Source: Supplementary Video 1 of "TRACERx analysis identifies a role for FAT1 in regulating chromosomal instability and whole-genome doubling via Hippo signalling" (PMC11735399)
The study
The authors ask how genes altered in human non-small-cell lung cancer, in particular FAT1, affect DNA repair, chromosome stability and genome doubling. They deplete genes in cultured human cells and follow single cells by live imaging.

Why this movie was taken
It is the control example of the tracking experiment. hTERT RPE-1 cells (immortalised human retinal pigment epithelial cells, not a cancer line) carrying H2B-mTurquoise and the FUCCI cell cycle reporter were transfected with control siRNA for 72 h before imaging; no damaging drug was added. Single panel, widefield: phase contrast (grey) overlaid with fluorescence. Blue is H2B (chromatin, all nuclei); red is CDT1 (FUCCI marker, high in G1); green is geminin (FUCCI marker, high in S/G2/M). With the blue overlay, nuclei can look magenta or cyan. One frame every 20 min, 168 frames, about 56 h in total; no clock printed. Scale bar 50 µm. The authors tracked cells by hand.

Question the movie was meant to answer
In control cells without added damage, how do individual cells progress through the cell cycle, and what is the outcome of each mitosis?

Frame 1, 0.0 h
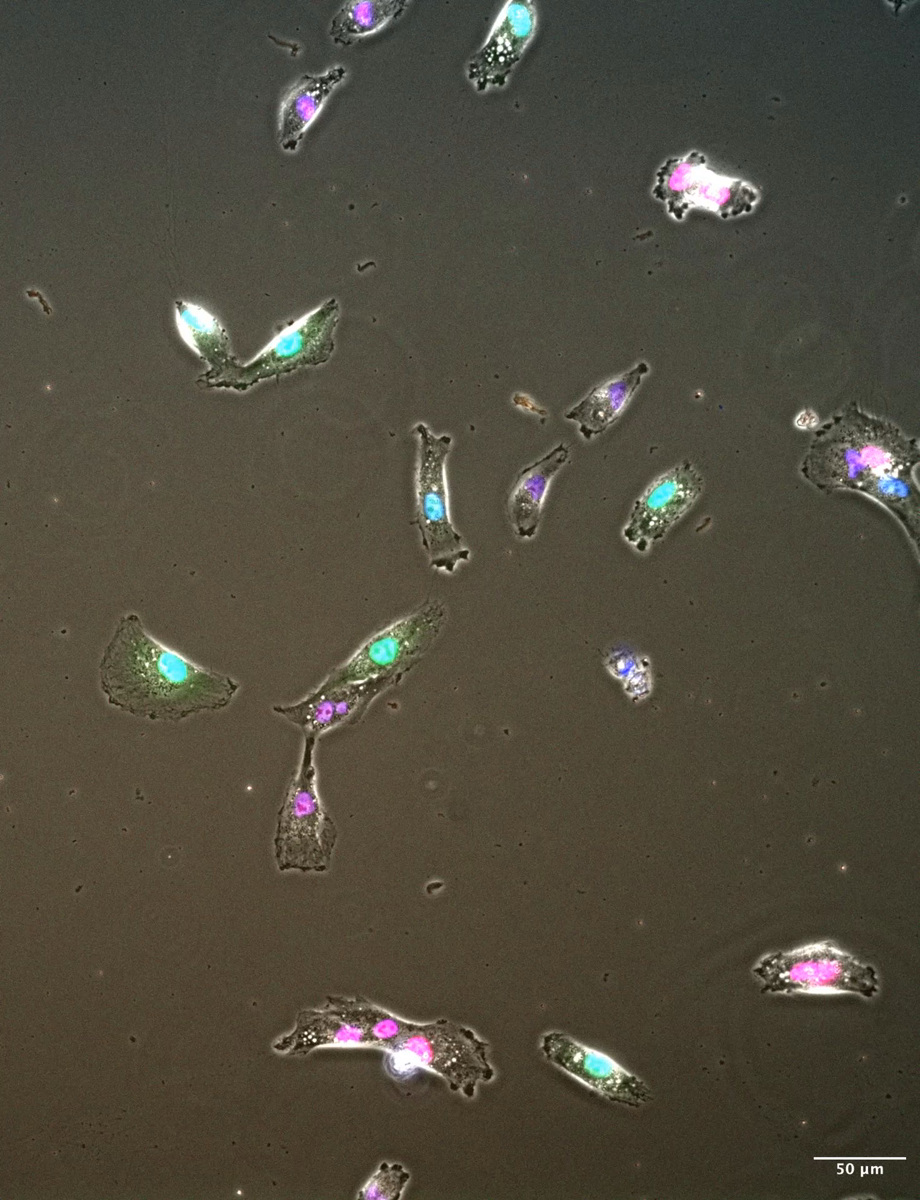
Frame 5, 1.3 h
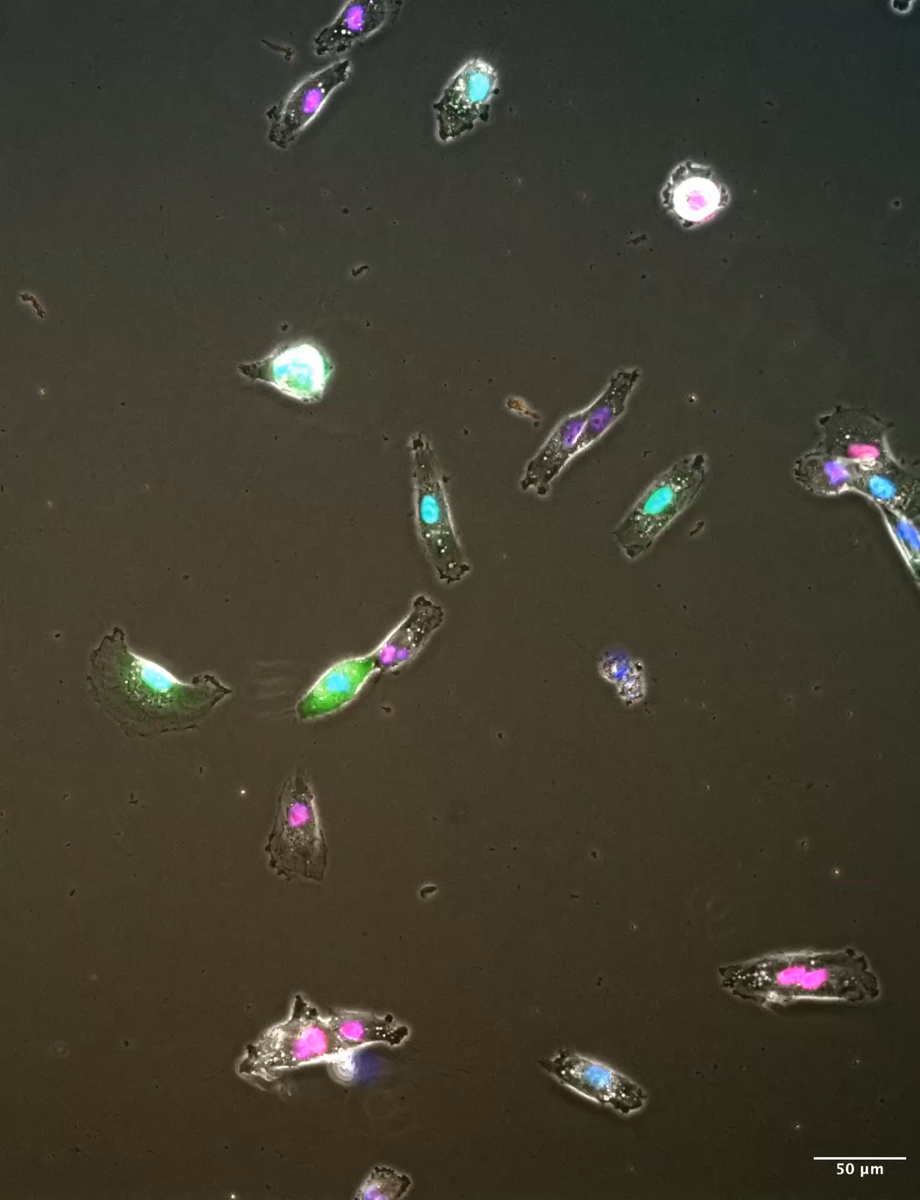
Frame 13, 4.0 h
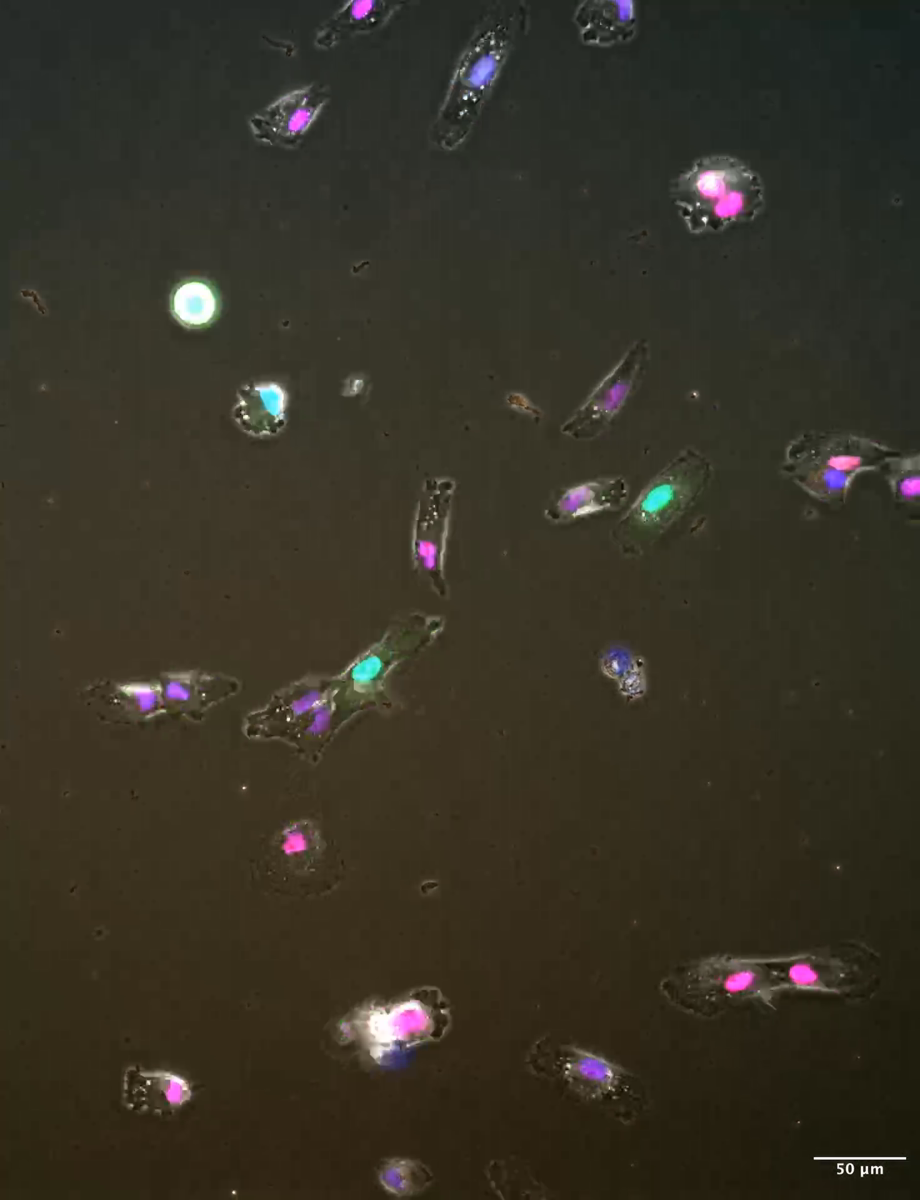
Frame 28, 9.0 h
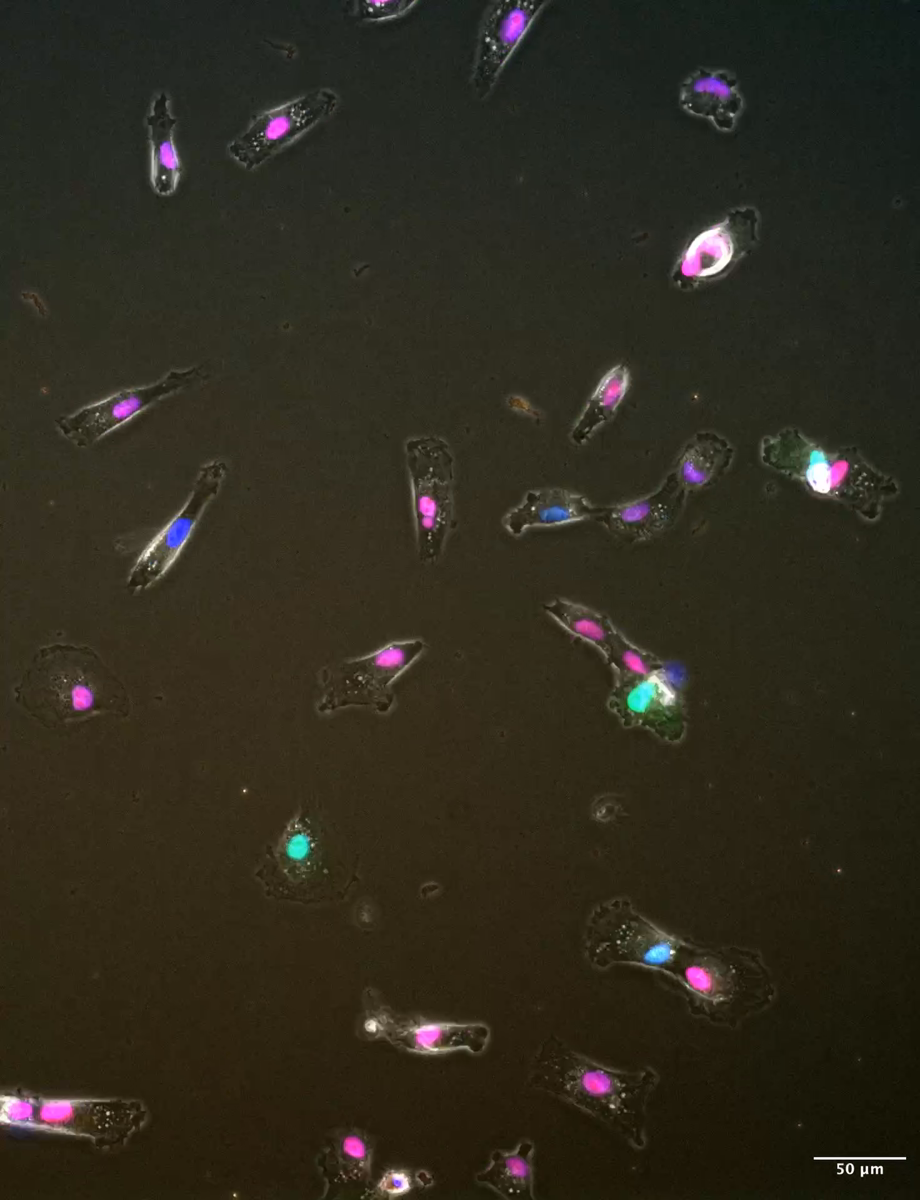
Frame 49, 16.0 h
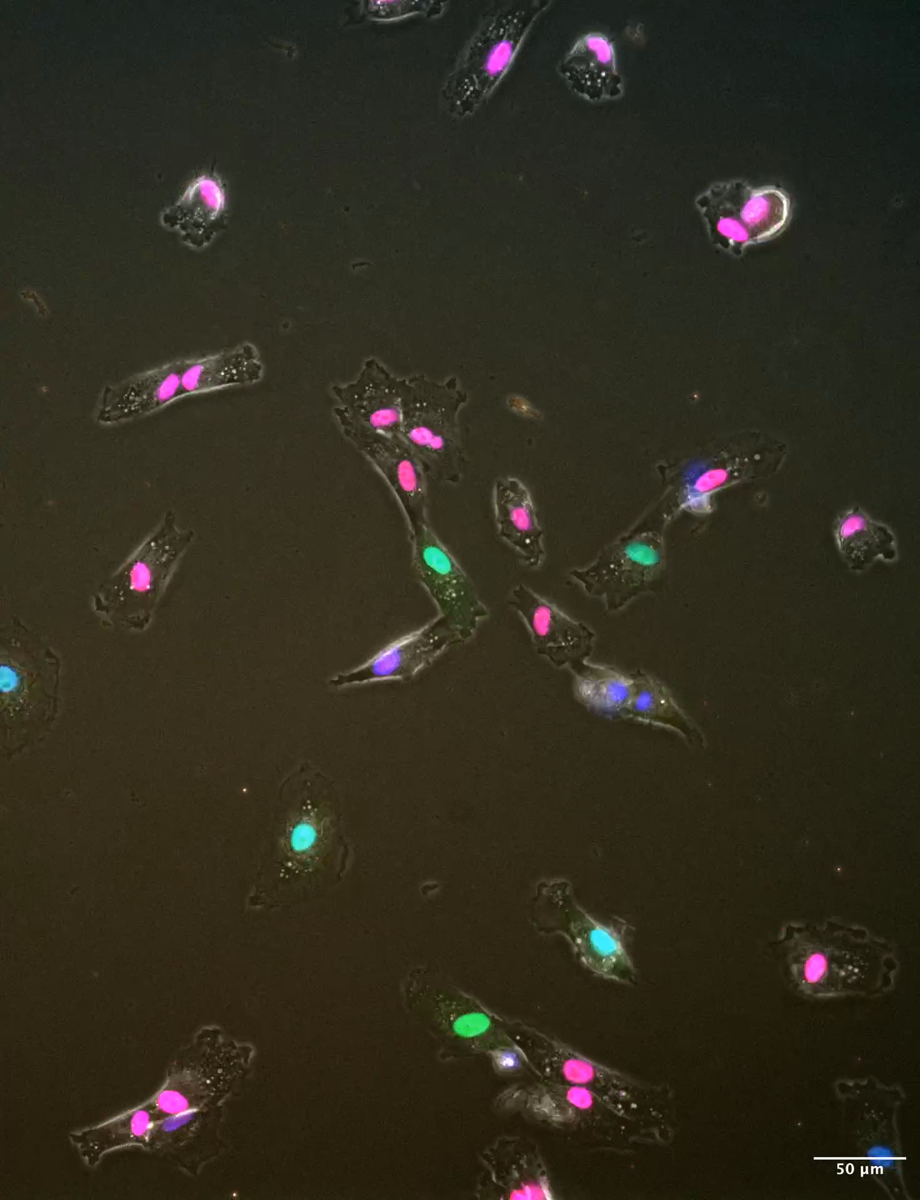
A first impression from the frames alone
Undamaged control cells already leaving G2 without mitosis in the first five hours. Seen: both cells start geminin-positive with one nucleus, lose geminin over hours without rounding, then gain CDT1. Known: slow geminin loss without mitosis follows p53-p21 signalling in RPE-1 cells damaged in G2 (PMC12316910). Inference: spontaneous replication damage, transfection or the start of imaging pushed cells already in G2 into a probably 4N G1-like state. The early timing matters because it may be a baseline or an onset artefact that affects any comparison with FAT1 depletion.

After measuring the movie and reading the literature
Untreated control cells sometimes skip division
In one control movie about 5 of 28 cells that seemed on the way to dividing switched back to a resting-like state without dividing, some early and some late, a baseline event that the paper already draws and plots.

First, what could not be tested. The movie carries no p21, damage marker or usable DNA content, and there is no untransfected, low-light or second FUCCI control movie. Cause, mechanism and ploidy are therefore open.

What is seen is clear. A cell that divides rounds up and loses geminin abruptly. The two named cells instead faded while flat, each with a single nucleus and no sister. Green above background fell from 167 to 27 and from 169 to 25 by frame 19; red rose about threefold, but mostly after the window the first reader gave. Nuclear area did not halve. Neighbours in the same frames kept geminin or visibly divided, so bleaching does not explain it.

The emphasis on the first five hours holds less well. Following geminin-positive cells through the movie gave 5 completed skips in 28 outcomes, about 18%, or 4 of 27 without one rounded, haloed cell whose geminin drop overlaps that of a true division. Two completed skips came late, at 20-25 h and 28-30 h, and a sixth was starting at the end. Early outcomes were somewhat richer in skips, 3 of 7 against 2 of 21, but p = 0.08, the split was chosen after looking, and the tally is one scorer's. Onset cannot be the whole cause; a partial effect is neither shown nor excluded.

One late cell became geminin-positive at about 9 h, so its skip followed about 12 h of observed S/G2. It then stayed geminin-negative, with slowly rising CDT1, for roughly a day. No skipped cell regained geminin while followed, but three were followed only briefly. The movie therefore shows withdrawal, and says nothing firm about genome doubling.

The pattern resembles p53-p21 driven G2 exit in RPE-1 cells, where geminin loss takes over four hours after damage or Nutlin-3A and under 30 min in mitosis (PMC12316910). The fit is incomplete: two cells here took only about two hours, and p21 was not imaged. I put p21 involvement at about even.

The source paper already covers the event. It names mitotic bypass, draws it, shows an example in Supplementary Fig. 8 and plots untreated controls at about 8%, with replicates up to about 19%, although that axis is labelled as EdU. My 18% is above its mean and inside its spread. It reports no significant rise on FAT1 depletion, so the control baseline was part of that comparison. What is left is only when skips occur relative to imaging start, which one field cannot settle. The finding is real, ordinary and already reported.

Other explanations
1) Mitosis missed between 20-min frames: about 4% for U, L, R, 106 (many intermediate frames, no daughter, no halving); about 20% for B, whose phase halo and fast drop are against me. 2) Bleaching or display change: about 2%; neighbours keep geminin and CDT1 rises. 3) Onset or medium-change artefact as the whole cause: about 10%; 2 completed skips at 20-25 h and 28-30 h speak against it. A partial onset effect stays possible (3 of 7 v 2 of 21, p = 0.08; medium changed before a 1 h settling period). 4) Transfection, light or sparse plating as cause: not excluded, no control movie. 5) Endoreplication: not shown. No return of geminin was seen in U (to about f92), L (f46), R (about f145), B (about f43) or 106 (f93 only), but follow-up is short for L, B and 106, so it is not excluded either.

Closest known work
Nearest: PMC11735399 (source, opened): same event in the same cells, baseline plotted; left over is only the timing within the movie. PMC12316910 (opened): RPE-1 FUCCI cells lose geminin over 4 h then gain CDT1 without mitosis after damage or Nutlin-3A, with p21 rising first; differs in being induced, and its no-damage example loses geminin within 30 min in mitosis. Abstracts only, not opened: PMC5418196, PMC6156224, PMC5007458 (damage-induced G2 exit), PMC3409679 (4N arrest in senescent fibroblasts).

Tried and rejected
Re-entry into S phase by skipped cells: not seen while followed; the cell turning blue near L at 19 h is a different cell. Bleaching and missed mitosis: rejected for U, L, R, 106. Peak drop per frame as a classifier: rejected, since B overlaps a true division and several peak drops are track switches. Automated track ends were unreliable at crossings and were checked by eye. Integrated H2B was not used: blue is near saturation and mixed with phase. A further paper from memory could not be opened.

